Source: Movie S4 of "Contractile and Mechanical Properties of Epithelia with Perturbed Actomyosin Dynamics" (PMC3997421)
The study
The authors look at the amnioserosa, the extra-embryonic epithelium that contracts during dorsal closure of the living Drosophila embryo. They change myosin or actin activity genetically, cut the tissue with a laser, and track how cell vertices move to infer the mechanical properties of cells and tissue.

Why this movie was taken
It is the example laser ablation for one of the genotypes compared, ASGal4/UAS-DiaCA, in which a constitutively active form of the formin Diaphanous is expressed in the amnioserosa to increase linear actin polymerization. ECadherin-GFP (white, single greyscale panel) marks the cell boundaries. Cuts in the study were about 20 µm long, spanned 3-4 cells and were mostly parallel to the anterior-posterior axis; the orientation and exact position of this cut are not stated. Frames are 0.3 s apart; the printed clock runs from -2.4 s to 102.3 s, with zero presumably the cut. Scale bar 10 µm. The caption cites Fig. 4D, but the matching stills appear to be Fig. 2D.

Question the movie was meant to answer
How do the cell vertices next to the cut and further away move after the ablation, if at all, in this genotype?

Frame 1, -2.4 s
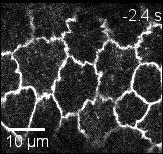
The amnioserosa is a single sheet of large, flat cells covering the gap in the back of the fly embryo. Its cells are joined by adherens junctions, where E-cadherin couples neighbours and, through catenins, connects to cortical actin. Known work shows that myosin pulls on this actin both along the junctions and in pulsing networks beneath the apical surface, so the cells shrink and help draw the flanking epidermis closed. Here active Diaphanous drives extra unbranched actin filaments, which could give myosin more track to pull on or make the cortex stiffer and more resistant. Cutting the sheet tests this: how fast vertices recoil reports tension relative to drag, and how the recoil slows reports viscoelasticity.

Before the cut, the epithelium is intact, with E-cadherin outlining closed cells that meet at clear vertices. Many junctions zigzag over a micron or so, especially around the larger cells, so they hold more length than the straight path between their vertices. That probably means low net tension along those contacts, or uneven cortical pushing and pulling; it does not rule out tension carried by the apical networks. Other contacts, notably around some smaller cells, are smooth or bowed, so mechanics probably differ from cell to cell. Junctions that fade toward the edges probably curve out of focus.

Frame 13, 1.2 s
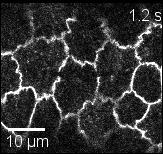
The laser interrupts two facing junctions of the central cell, and the sheet recoils at once, but only slightly. Contacts are whole at clock 0.0 s; at 0.3 s each has lost E-cadherin over about 1.2-1.5 µm, and the cytoplasm between them dims in a strip that appears to continue into a neighbour, consistent with a cut crossing this cell. In that same frame the vertices at the two ends of each cut contact are already 0.1-0.2 µm further apart, and by 1.2 s nearly 0.3 µm, about ten times their jitter before the cut. Vertices several cells away move less than 0.1 µm.

The vertices therefore part at roughly 0.3 µm/s over the first second, against about 1.3 µm/s in the wild-type control movie of the same study. Initial recoil speed reflects tension over drag, so active Diaphanous has probably lowered net tension across the cut, or raised resistance to movement. The instant displacement makes it unlikely that the gaps are bleached E-cadherin alone. The remaining stubs keep their kinks, but zigzag contacts do not by themselves explain weak recoil, since wild-type contacts zigzag too and still spring apart.

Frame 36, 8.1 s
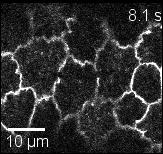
The cut tissue is recoiling, slowly and with steadily falling speed. The vertices at the ends of both cut contacts, nearly 0.3 µm further apart at 1.2 s, reach about 0.6 µm by 8.1 s. Most of this comes from the lower vertices, which move away from the cut by 0.4-0.5 µm; the upper ones retreat by 0.1-0.2 µm, and a small common drift may add to the difference. Vertices of the adjoining cells follow in the same outward sense, mostly by 0.1-0.4 µm, and those several cells away along the cut line hardly move, so the released strain dies out with distance. The kinks and the hooked end persist.

A fast start followed by slowing is what a viscoelastic sheet should do. The slowing takes a few seconds, much as in the wild-type control movie, but the wild-type vertices separate by 2.5-3.5 µm in the same time. Greater drag alone should have slowed the approach, and greater stiffness alone should have quickened it; a similar relaxation time with a four- to sixfold smaller displacement is more simply explained by low net tension. Drag and stiffness rising together could still mimic this.

The gaps have not refilled. Dimming of contacts along the cell's far sides is probably focus drift or bleaching rather than junction loss.

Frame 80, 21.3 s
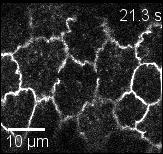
The recoil is dying away: over another 13 seconds the vertices at the ends of the cut contacts separate by only about 0.2 µm more, reaching about 0.75-0.8 µm. The cut cell is still lengthening across the cut, mainly because the vertices at its lower end keep moving outward. Both E-cadherin gaps stay near 1.5-1.6 µm wide, so the cell and its stubs move largely with their vertices rather than the severed tips pulling apart.

The sheet is thus approaching a new balance only slightly different from the old one, as a viscoelastic tissue that had little tension to release would. Nothing yet draws the wound shut, whereas in the wild-type control movie the edges have begun to return by this time.

The uncut contacts around the central cell fade until about 20 s, then regain much of their E-cadherin signal within a single 0.3 s frame, without any sideways jump. That is far too fast for junction reassembly or recovery from bleaching, so the imaged plane was probably reset and the junctions persisted throughout. The gaps remain when the contacts sharpen, so defocus does not explain them.

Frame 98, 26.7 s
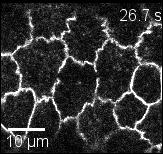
The cut sheet has nearly stopped recoiling: between 21.3 and 26.7 s the vertices at the ends of the cut contacts keep the 0.7-0.8 µm of extra separation they had gained, within the uncertainty of the tracking. Both E-cadherin gaps remain about 1.6 µm wide, and no wound contraction has begun. The hooked stub and the zigzags in uncut contacts persist, so the small stretch has not pulled this spare length straight.

At 26.4 s, in a single frame, contacts around the central cell and far from the cut sharpen together, while the outline at the top of the small rounded cell broadens slightly. Junctions cannot recruit E-cadherin that fast, so the imaged plane has probably shifted relative to the sheet; the recovery near 20 s was only partial. In this clearer view the surrounding junctions and vertices are continuous, leaving the cut sites as the only clear breaks. The damage has thus stayed local.

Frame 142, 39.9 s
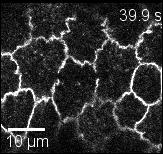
The cut epithelium has almost settled by 40 s: the vertices at the ends of the cut contacts are now about 0.8-0.9 µm further apart than before the cut, little changed in this interval. Both E-cadherin gaps stay about 1.6 µm wide, the stubs keep their kinks, and no contracting wound edge has appeared.

The three cells around the cut have opened slightly. The central cell and the flanking neighbours that share its cut contacts each cover roughly 6-7% more area than before, while an intact small cell beside them has grown by only about 2%. Release of stored tension in the damaged cells would do this, although focus changes affect such areas. Wild-type amnioserosa cells pulse with periods of about four minutes (PMC3174941), so 40 s would often catch part of a contraction; its absence here hints that active Diaphanous also damps apical pulses, though the span is too short to be sure.

Contacts around the neighbour below the cut cell gradually blur, while those of the small rounded cell stay sharp. The fading junctions keep their paths and vertices, so this part of the sheet is probably tilting or sinking out of focus rather than losing adhesion.

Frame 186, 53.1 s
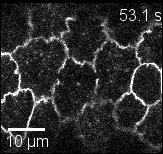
The recoil around the cut is essentially over by 53 s: the ends of both cut contacts stay about 0.9-1 µm further apart than before the cut, with no sign of wound contraction. Both gaps in E-cadherin are about 1.6-1.7 µm wide, and the hooked stub persists. A new, slower change may be starting elsewhere: the uncut contact along the cut cell's upper side, steady until about 35 s, has shortened by about 0.2 µm since 40 s as the vertex above the other cut contact moves along it. The cell above might be contracting, or the sheet may be tilting.

Contacts along the lower side of the cut cell, and some above it, blur steadily, while the small rounded cell stays crisp. On the cut contact farther from the hooked stub, the lower remnant fades at its uncut base but stays sharp at its severed tip. Junctions dismantling from the wound would probably fade the other way, so a curved sheet drifting in depth is more likely. The blurred vertices at the cut cell's lower edge are now less reliable markers, and slow movement in depth would not register as in-plane recoil.

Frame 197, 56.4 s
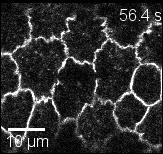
The cut sheet holds its slightly opened shape at 56 s, and the surrounding junctions prove to be intact. At 56.1 s, in a single frame, E-cadherin contacts along the cut cell's lower side, and others farther away, sharpen together after staying blurred for the preceding seconds, without jumping sideways. Adhesion cannot rebuild that fast across many cells, so the imaged plane has probably shifted relative to the sheet. The lower remnant opposite the hooked stub is now crisp from its severed tip toward its base, strengthening the case against junctions dismantling from the wound.

The lower vertices, unreliable a few seconds ago, reappear where their blurred traces lay, about 1 µm outward of their positions before the cut. The blur had therefore hidden no new movement, and the small early recoil has been kept rather than reversed. Both gaps remain about 1.6-1.8 µm wide, and the kinks persist in cut and uncut contacts alike, so no pulling strong enough to straighten this spare junction length has developed.

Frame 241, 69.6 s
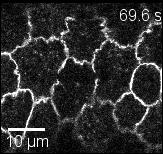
The cut cell keeps the extra length it gained early on, and no contracting wound edge appears by nearly 70 s. The ends of the hooked-stub contact are still about 1 µm further apart than before the cut; those of the other cut contact creep to about 1.1-1.3 µm. The gaps stay about 1.6-1.7 µm wide.

The slow movement is now mostly sideways. Much of the sheet drifts by about 0.1 µm toward the hooked-stub side over these 13 seconds, probably embryo movement, but the upper vertex of the other cut contact travels about twice as far. The uncut contact along the cut cell's upper side therefore shortens by another 0.3 µm or so, while the vertex at its opposite end hardly moves. Rigid drift cannot do that, so the cell above is perhaps contracting, or the sheet is tilting locally. Zigzags elsewhere persist, so general tension is not building.

Contacts below the cut cell fade again along the same paths. Given their earlier abrupt return, this is most likely renewed defocus, and those lower vertices are again poor markers.

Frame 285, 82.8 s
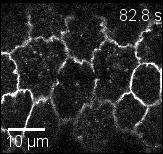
The cut epithelium keeps its small opening at nearly 83 s without contracting around it. The ends of the hooked-stub contact remain about 1 µm further apart than before the cut, and both E-cadherin gaps are about 1.7-1.8 µm wide. The cut cell's upper, uncut contact goes on shortening, by another 0.3-0.4 µm in this interval. The central cell no longer grows, but the two flanking neighbours that share its cut contacts do, by about 2% since 70 s. The movement near the cut is thus no longer simple recoil; a slow exchange of area between neighbours, perhaps with the cell above contracting, would fit.

The cut cell's contacts, including those above it, gradually lose sharpness, while the rounded cell and the smooth-sided cells on the opposite flank stay crisper. General bleaching should dim them all, so the middle of the sheet is probably moving out of focus again, which also makes these small area changes less certain.

The hooked stub fades along its shaft, leaving a brighter spot at the severed tip. E-cadherin might be clustering there, but defocus could give the same appearance. After more than 80 s the gaps have not refilled, again as expected of real severing.

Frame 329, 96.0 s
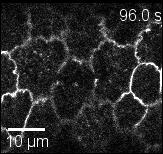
The cut sheet neither springs further open nor closes by 96 s, but it is still slowly changing shape. The ends of the hooked-stub contact are about 1-1.2 µm further apart than before the cut. Those of the other cut contact are about 1.2-1.6 µm apart beyond their original spacing, less certain because both are blurred. The cut cell's upper contact shortens by about another 0.3 µm, and the cell above narrows by a similar amount between its lower corners, strengthening the idea that it is contracting. Even the smooth-sided cells farther away drift by about 0.1 µm toward the hooked-stub side.

The cut cell's contacts and those above it keep fading along unchanged paths, while the rounded cell stays crisp, so further defocus in the middle of the sheet remains likelier than junction loss. The bright spot at the hooked stub's tip has dimmed too, which weakens the earlier suggestion of E-cadherin clustering there. That loss of signal makes the gap beside it look slightly wider, about 2 µm, while the other gap keeps its 1.7 µm. The opposite lower stub keeps a bright tip, so its severed end still serves as a marker.

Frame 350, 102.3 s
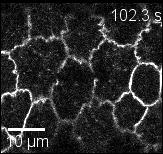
The cut epithelium ends the movie slightly opened and unhealed: over about 102 s the vertices at the ends of the cut contacts have moved roughly 1-1.5 µm further apart. At 98.7 s, in a single frame, E-cadherin contacts around the cut cell and above and below it sharpen together, so the sheet has probably been brought back toward focus with its junctions intact. The hooked stub regains its shaft, indicating that its fading was not disassembly and leaving little support for E-cadherin clustering at its tip.

In this clearer view both gaps remain open, about 1.9 µm wide, only 0.3-0.7 µm more than just after the cut. Kinks persist in cut and uncut contacts, and no contracting wound edge has formed, whereas in the wild-type control movie the edges have come back together by this time. The shortening of the cut cell's upper contact is confirmed in the sharper image, so defocus did not create it. Active Diaphanous has thus probably left little net tension to release and little contraction to close the wound. This single cut cannot exclude a cortex that is both stiffer and more viscous, or incomplete severing.

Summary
The amnioserosa transmits actomyosin force through E-cadherin junctions, so cutting it tests tension against drag and stiffness. Before the cut, closed cells met at zigzag contacts. At 0.3 s, two facing contacts of one cell had gaps of about 1.2-1.5 µm, and the sheet recoiled at once, weakly. The vertices at the ends of the cut contacts separated by nearly 0.3 µm in the first second, 0.6 µm by 8 s and about 0.8 µm by 21 s, then nearly stopped. The cut cell and its two cut neighbours opened by 6-7% in area by 40 s. From about 35 s a slower movement, partly sideways drift, followed.

The gaps ended about 1.9 µm wide, neither refilled nor closed by a contracting edge. Contacts faded gradually and returned in single frames near 20.4, 26.4, 56.1 and 98.7 s, too fast for junction turnover, so the imaged plane probably shifted. Active Diaphanous therefore probably left low, but not zero, net tension.

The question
The vertices do move, in a small, damped recoil. Those at the ends of both cut contacts separate at about 0.3 µm/s at first, slow within a few seconds, and reach about 0.8 µm at 21 s and 1-1.5 µm at the end, mainly because the lower ones move away. Further vertices follow in the same outward sense but less: mostly 0.1-0.4 µm at 8 s in the adjoining cells, and hardly at all several cells away along the cut line. Later sideways shifts of 0.5-1 µm look largely like drift.

In the wild-type control movie the vertices separate at about 1.3 µm/s and by 2.5-3.5 µm, then come back together. The slowing takes a similar time in both, which favours lower tension over a purely stiffer or purely more viscous sheet. One cut per genotype cannot settle this, since stiffness and drag could both rise, or severing be incomplete.

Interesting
First, the uncut contact along the cut cell's upper side shortens from about 7.5 to 6.2 µm, starting near 35 s, while the cell above narrows late on. That cell might be contracting, spontaneously or in response to the cut, or a flanking cell might be expanding into the space. The shortening is clear, its cause is not. A myosin reporter in cut and uncut embryos would test this.

Second, zigzag contacts border large cells, while the rounded cell keeps smooth, bowed ones. In other work, less straight amnioserosa junctions recoil more slowly (PMC6291457), so the smooth contacts may carry more tension. Zigzags are not peculiar to active Diaphanous, though: wild-type contacts in the control movie zigzag too and still spring apart. The tension released may therefore lie largely in the apical networks. Cutting single contacts and apical surfaces separately would test this.

Third, the two flanking cells whose shared contacts were cut keep growing, by roughly 13-16% by the end, whereas the central cell stops at about 7%. Damaged apical networks in the flanking cells may be yielding to neighbours that still pull, but drift and refocusing limit confidence. Volumetric imaging of cut and uncut cells would separate these.

